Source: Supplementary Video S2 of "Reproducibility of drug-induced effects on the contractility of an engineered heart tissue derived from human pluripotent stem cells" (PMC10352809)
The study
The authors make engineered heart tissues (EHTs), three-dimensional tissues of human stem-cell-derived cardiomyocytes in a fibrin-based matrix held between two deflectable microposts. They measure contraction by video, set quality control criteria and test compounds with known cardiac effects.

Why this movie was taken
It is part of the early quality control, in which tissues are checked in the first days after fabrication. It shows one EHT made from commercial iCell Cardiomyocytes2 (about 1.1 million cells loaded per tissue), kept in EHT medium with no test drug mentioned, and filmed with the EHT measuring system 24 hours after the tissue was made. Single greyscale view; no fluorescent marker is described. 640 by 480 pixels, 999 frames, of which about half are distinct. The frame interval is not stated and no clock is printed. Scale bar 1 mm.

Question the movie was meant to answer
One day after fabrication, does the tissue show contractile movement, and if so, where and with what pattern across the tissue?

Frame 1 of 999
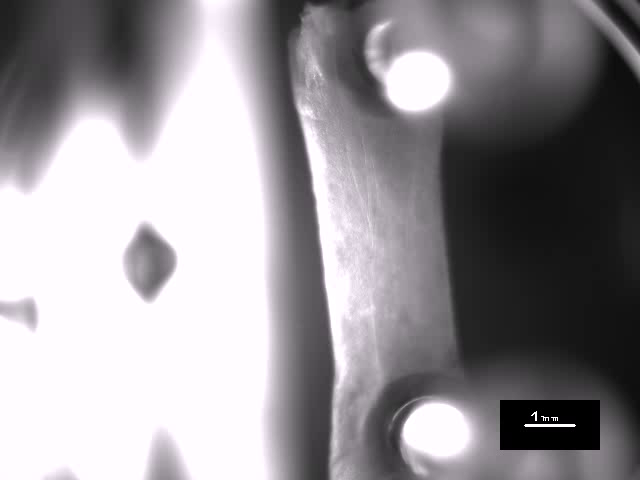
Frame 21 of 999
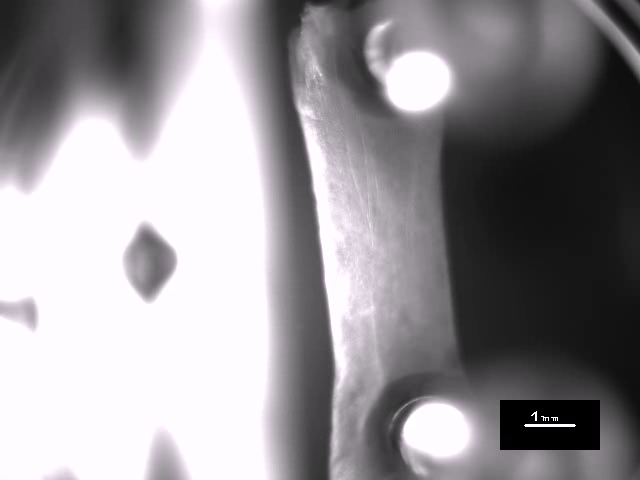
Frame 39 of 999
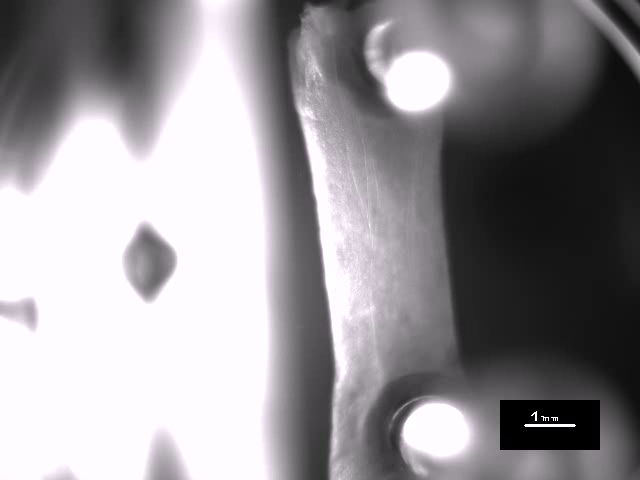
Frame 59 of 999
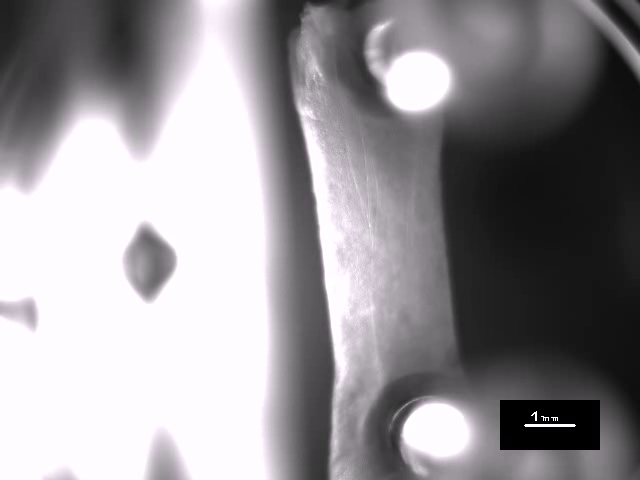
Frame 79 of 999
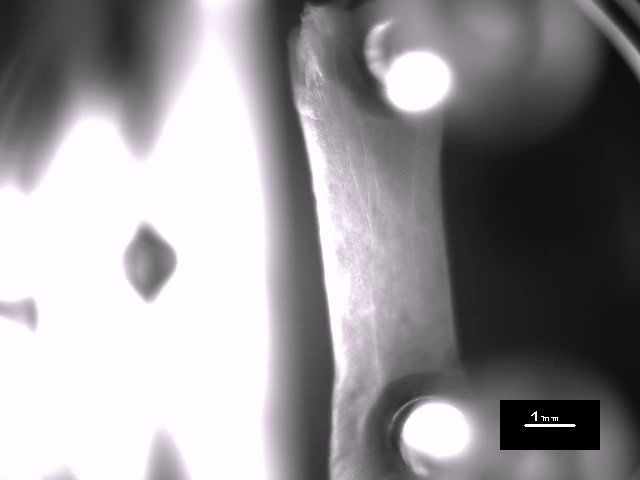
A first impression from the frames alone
One steady rhythm drives the whole day-one tissue, although the movie is titled asynchronous beating. The notes measure thirteen weak beats with starts 72 to 82 frames apart, and none is missed. The kymograph across the lower half of the bright free edge independently shows thirteen evenly spaced bands. Strip ends, free edge and posts start within a few frames of one another, a spread the notes found similar to the day-14 tissue titled synchronous. From other work, coupled cardiomyocytes can follow one pacemaking group through gap junctions. I infer two options: early electrical coupling across much of the strip, or one active region pulling passive matrix. The label 'asynchronous' may then describe spatially uneven shortening rather than several rhythms. That would matter for a quality criterion, because uneven force and uneven timing have different causes.

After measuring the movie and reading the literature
Day-one heart tissue hides a second rhythm
In one movie of one heart-muscle strip, a day after it was made, the visible beat is a single regular rhythm, but tracking finds a weaker, slower motion near the upper left edge that drifts out of step with it, which fits the authors' word "asynchronous".

The question was whether a heart tissue titled 'asynchronous' on day one is really driven by a single rhythm. Two limits come first: there is one day-one movie, and motion alone cannot show which cells are active or electrically coupled.

The visible part of the claim holds. All thirteen beats occur, 78.2 frames apart on average with 3% variation, and nearly all patches with a strong rhythm share that period. The strip ends move toward each other; the posts barely move, near the level of camera shake.

The conclusion does not hold. I removed everything locked to those beats and asked what was left. A second period of about 90 frames remained in the tissue, not in the background objects. Tracking the edges by simple brightness crossing, a different method, found it in six of eight edge bands, three of eight after correction. On the upper left edge it carries 27-29% of the remaining variance, and none of 500 noise surrogates matched it; the mirror period expected from faulty subtraction was empty. Its eleven events slide past the main beat without phase preference (R=0.09). It is half as large as the main beat there, about 2.7 micrometres, and reverses direction lower down, as if a small patch pulled and the rest bent.

Some results went the other way. Several tissue regions lack the component, including the inner part of the upper end; one post axis has a weak peak at 87.5 frames; one of five events in the relaxed phase is within noise. Intervals across skipped beats are a little longer (98 against 90), which fits a delayed, dropping response. That rival, about 0.2, would need delays spanning almost the whole cycle.

Of three later movies, only the day-90 one is an informative control: it lacks the component, though an added one of 0.05 pixel was found. The day-14 movie would have missed that size.

The best account is two rhythms: a dominant one, shared by or passively transmitted through most of the strip, and a slower local one not yet captured. The second motion is seen; that it is an uncoupled pacemaking patch is inferred.

The source paper already calls day-one beating asynchronous and judges it by eye. Coherent beating of human fibrin tissues is reported from day 5-10, and independent rhythms before coupling are known in cells. What is left as new is one measured example, in one tissue, supporting the authors' label. It needs a second day-one recording and calcium imaging.

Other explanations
1. First reader: one rhythm through the whole tissue (early coupling, or one active region pulling passive matrix), 'asynchronous' meaning only uneven shortening. For: 13 of 13 regular beats, patch periods near 78. Against: the 90.5-frame component with sliding phase. The dominant rhythm may itself be coupled or passively transmitted; the movie cannot tell. As the full account: about 0.12.
2. Wenckebach-like delay: the patch follows the main beat with growing delay and drops about one in seven. For: lags grow then reset, beats 4 and 12 unused, interval 98 frames across a drop against 90 otherwise (only two drops). Against: delays would span 9-66 of 78 frames over a few millimetres (implausible by established knowledge, not excluded), and no steady shrinking of the increments is seen. About 0.2.
3. Camera shake, drift or illumination: static checks negative at 89.5. About 0.03.
4. A neighbouring tissue shaking the rack: it should move the posts or the whole strip alike. One post axis has p=0.02 at 87.5 frames, so this is not fully clean, but the sign reverses along the strip and amplitude is 9 thousandths of a pixel there against about 50 at the edge. About 0.03.
5. Imperfect removal of the main beat, or alternans: would give mirror sidebands or a simple ratio; 69.4 frames is empty. About 0.05.
6. Compression distortion: not expected to slide steadily at one edge; not tested on an uncompressed file. About 0.03.

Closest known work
Nearest opened: PMC10352809 (the source), which already names day-1 beating asynchronous; it gives no measurement of rhythms that I found. PMC3197640 (opened, passages): fibrin human EHTs show coherent, post-deflecting beating only from day 5-10. Same: format and early incoherent stage. Differs: rhythms before that are not resolved in the passages read.
PMC3123623 (opened, passages): two mouse cardiomyocytes on a chip keep independent rhythms until linked, then synchronise. Same principle, single-cell scale.
PMC10828555 (opened, passages): human EHTs start twitching about 48-96 h after casting; no rhythms separated.
By search abstract only: PMC8178324 and PMC7552607 (synchronisation of clusters and heart fragments), PMC8828044 (asymmetrically paced EHT).
Left as new: one measured example, in one tissue, of a dominant rhythm and a weaker non-locked one at 24 h.

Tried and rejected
Dense strain maps from the beat average: too noisy and aperture-limited along the smooth edge to locate the active zone. The whole-tissue residual spectrum first suggested many periods; 36 of 55 flagged peaks lay at 85-94 frames, 19 elsewhere. A possible second rhythm in Video 3 at 153-155 frames: no consistent peak by region, residual dominated by one early beat. No conversion to seconds or beats per minute, because the frame rate is not stated. Eight title-and-abstract searches found no report of two rhythms in a day-1 engineered tissue; this covers open papers only. Not run: held-out prediction across halves, formal model comparison of independent clock against Wenckebach block, test of compression on an uncompressed file (none available).

